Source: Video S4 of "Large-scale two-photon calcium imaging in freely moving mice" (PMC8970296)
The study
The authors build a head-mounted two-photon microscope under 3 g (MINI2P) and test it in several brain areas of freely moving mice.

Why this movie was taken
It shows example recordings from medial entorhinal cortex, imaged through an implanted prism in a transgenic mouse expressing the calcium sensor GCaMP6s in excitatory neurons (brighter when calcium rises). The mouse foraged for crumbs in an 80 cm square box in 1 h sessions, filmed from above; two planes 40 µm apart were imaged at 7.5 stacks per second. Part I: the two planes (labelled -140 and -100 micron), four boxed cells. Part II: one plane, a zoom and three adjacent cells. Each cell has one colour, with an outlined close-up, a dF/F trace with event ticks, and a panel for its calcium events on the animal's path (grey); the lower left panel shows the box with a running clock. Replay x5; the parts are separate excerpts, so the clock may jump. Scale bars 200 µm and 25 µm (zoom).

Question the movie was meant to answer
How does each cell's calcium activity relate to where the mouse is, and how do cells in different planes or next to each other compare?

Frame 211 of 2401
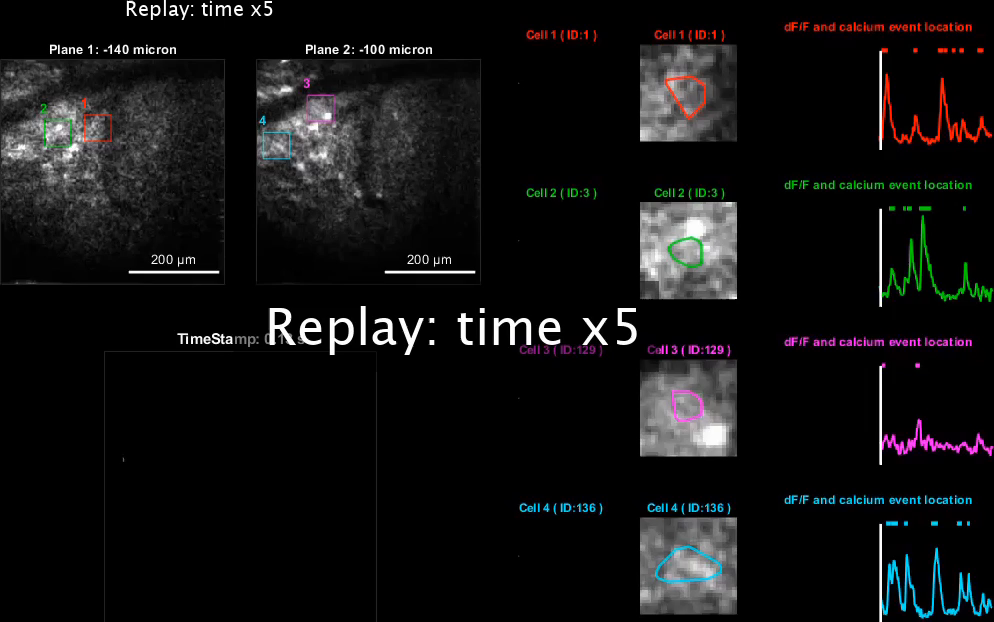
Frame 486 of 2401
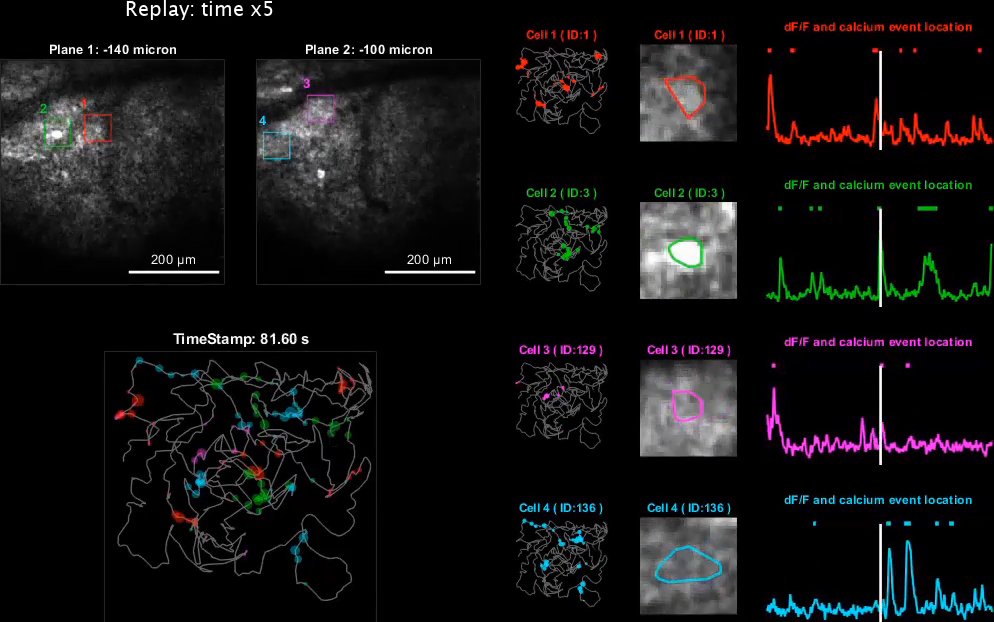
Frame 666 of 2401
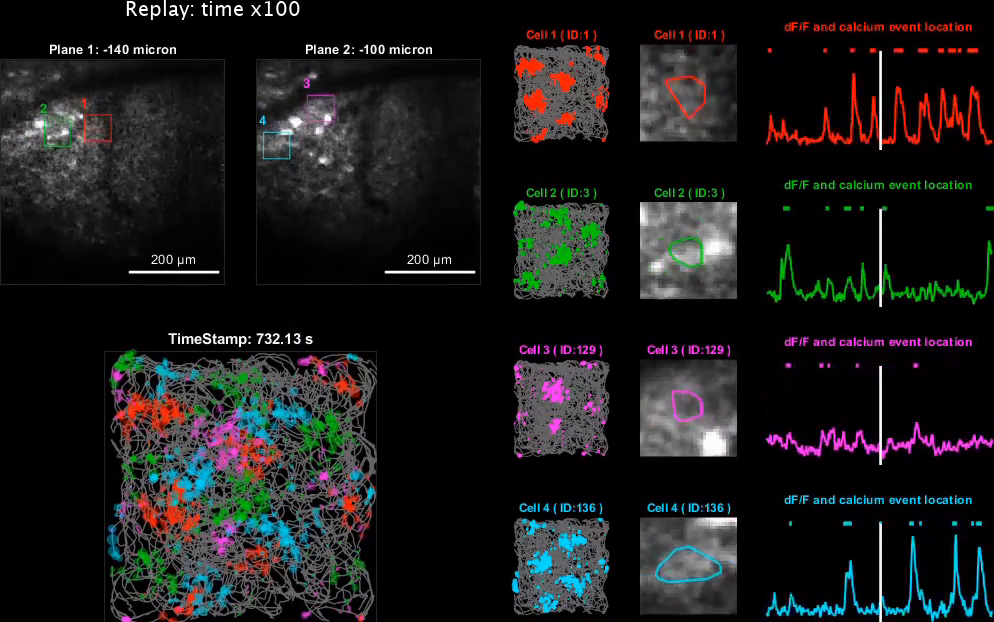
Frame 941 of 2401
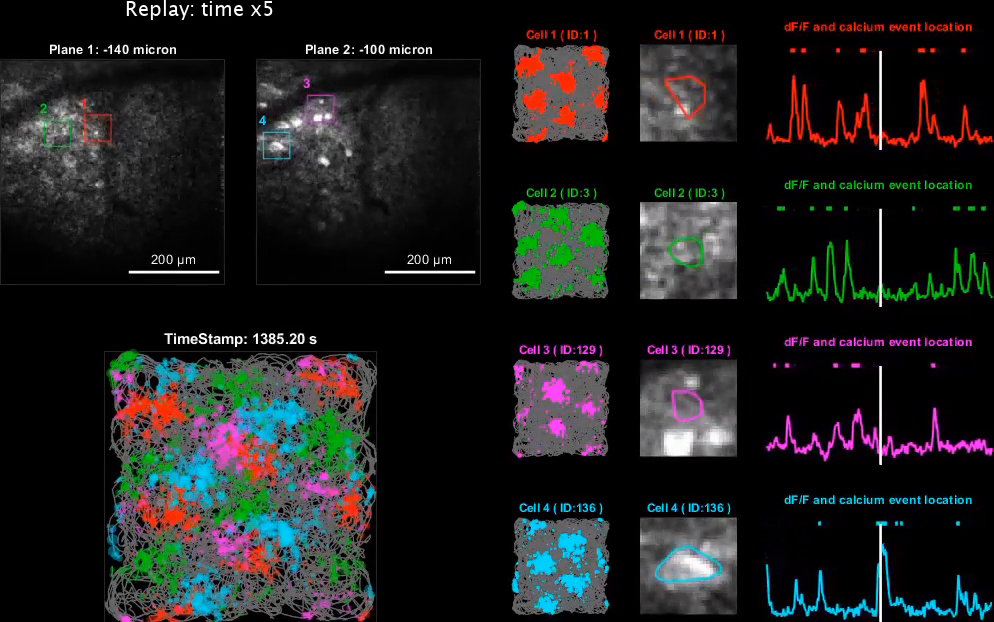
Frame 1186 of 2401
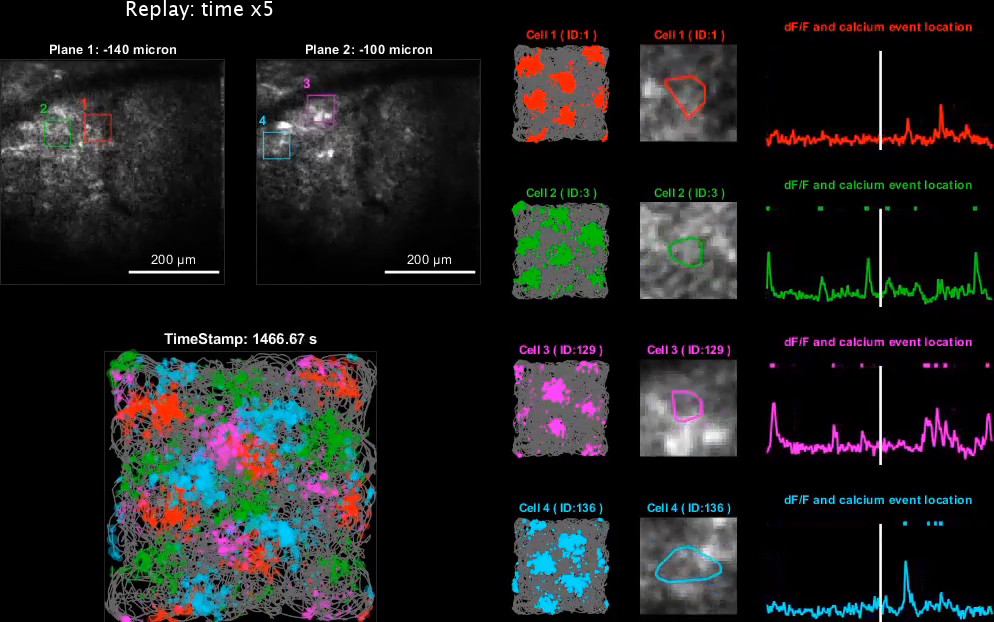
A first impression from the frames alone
Two separated neurons carry nearly the same grid phase, while touching neurons do not. Seen: their accumulated fields lie within a few cm of each other, and several early transients (about 2–4, 17 and 37 s) coincide at equal clock times. Part II cell 1's touching neighbours are offset by a large part of the spacing. Inference: the two could be a co-modular pair sharing network input, or one instance of a phase map that repeats across tissue. The pair was chosen by the authors, so it may be chance.

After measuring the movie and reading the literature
Two separate grid cells share a grid phase
In one mouse recording, two separate nerve cells in the entorhinal cortex were active at almost the same places and often at the same moments; one such match among seven grid cells is about what chance would give, and the movie cannot show whether anything beyond shared place preference links them.

A grid cell fires at the corners of a triangular lattice covering the floor. Cells of one module share spacing and orientation and differ in phase, the offset of the lattice. The first reader noticed that two cells shown in different parts of the movie seem to share a phase, whereas three touching cells do not.

The decisive tests could not be run. The path panel saturates, so synchrony cannot be corrected for position, and only seven grid cells are displayed, too few to relate phase to distance.

The observation itself holds, for 1 of 21 pairs in one recording. Both parts replay the same session: path and -100 µm images agree at equal clock times. With spacing near 31.5 cm, the lattices of IDs 136 and 113 are offset by 3 cm, while the three touching pairs are offset by 13-15.5 cm. Over 1460 s the pair's traces correlate at 0.56 with zero lag, and about 60% of events coincide within 1.5 s, against 26% by circular shift. They are two cells: each trace projects to its own image peak, r 0.89 and 0.87, about 66 µm apart, or nearer half that, because the scale bars disagree.

What the pair means is less certain. A random pair lands within 3 cm about 3% of the time, so one such match among 21 is an even bet (inference), and the authors chose the cells. Simulated independent cells 3 cm apart reached a trace correlation of 0.50 or more in 4 of 9 settings, those with sharper fields and session-like speeds. The other five fell short, an earlier blunter simulation fell far short, and a line through the other 20 pairs predicts only 0.30. No setting matched overlap and timing of all pairs. Shared input is thus neither needed nor excluded.

A repeating phase map is also unsupported but not excluded. Among 91 detected spots, image correlations above 0.5 were slightly commoner at 50-100 µm (about 1.3-1.4% of pairs) than farther apart (0.2-0.3%). The counts are tiny, the pairs not independent, the spots not known to be grid cells, and no shuffle was run.

The source paper reports mixed phases among neighbours and plots such a trio. It displays maps of all 310 grid cells, but I found no comparison of this pair. The general point is known: in rats, position-corrected correlations are positive at small phase differences and fall with phase difference, and no link between anatomical distance and phase was apparent (PMC4340907). The two other movies opened cannot test it.

I judge this a real but ordinary pair: about 70% for chance phase match with timing set mainly by shared location.

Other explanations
1. Shared network input beyond position, about 20%. For: synchrony exceeds the linear prediction, 5 of 9 independent-cell settings fall short, and published position-corrected correlations are positive at small phase differences (PMC4340907). Against: 4 of 9 settings reach the observed r without it. Untested directly.
2. A phase map repeating across tissue, about 5%. For: among 91 detected spots, pairs with image r > 0.5 are more frequent at 50-70 µm (1.3% of 237) and 70-100 µm (1.4% of 435) than at 30-50 (0.6% of 173), 100-150 (0.2% of 840) or 150-250 µm (0.3% of 1600); r > 0.4 also peaks at 70-100 µm (2.8%). Against: counts are tiny, pairs are not independent, the spots are clustered and not identified as grid cells, they may include 136 and 113, and mean r is -0.01 to -0.02 at these distances. No shuffle was run.
3. One cell split in two, or bleed-through, about 3%. Against: separate pixel peaks, about 40% unshared events, and 3 of 3 touching pairs uncorrelated.

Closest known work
Nearest: PMC4340907 (opened), Dunn et al. 2015. Same: grid cells with close phases are positively correlated, even after position is removed, including pairs on different tetrodes; it also states that no relation between anatomical distance and phase difference was apparent. Differs: rat tetrodes, many pairs, an actual position correction. Left as new here: only one two-photon example of a separated close-phase pair, with weaker controls.
PMC8970296 (source): mixed phases among neighbours.
PMC8851479 (opened; no match for "phase"): same region and imaging approach.
Heys 2014 and Gu 2018, recalled from memory on grid-phase micro-organisation, could not be opened under the ids tried and are leads only.

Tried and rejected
- First tick extraction was contaminated by the cursor (false train every 1.7 s, spurious 113-128 link). Fixed by excluding ±2 s around the cursor.
- A first simulation with blunt fields and nominal speeds of 10-20 cm/s gave r about 0.09-0.14 at 3 cm and map overlap 0.60-0.62 against the observed 0.71; taken alone it would suggest strong coupling. The second covered sharper fields and slower running; 4 of 9 settings reach r 0.50.
- An earlier draft called the spot-pair correlations flat with distance; the counts show a weak excess at 50-100 µm, now reported.
- Position regression was not possible (saturated path panel). The spot test uses about 169 sparse frames; it does recover the 136-113 link (image r 0.61) and higher correlation below 20 µm.

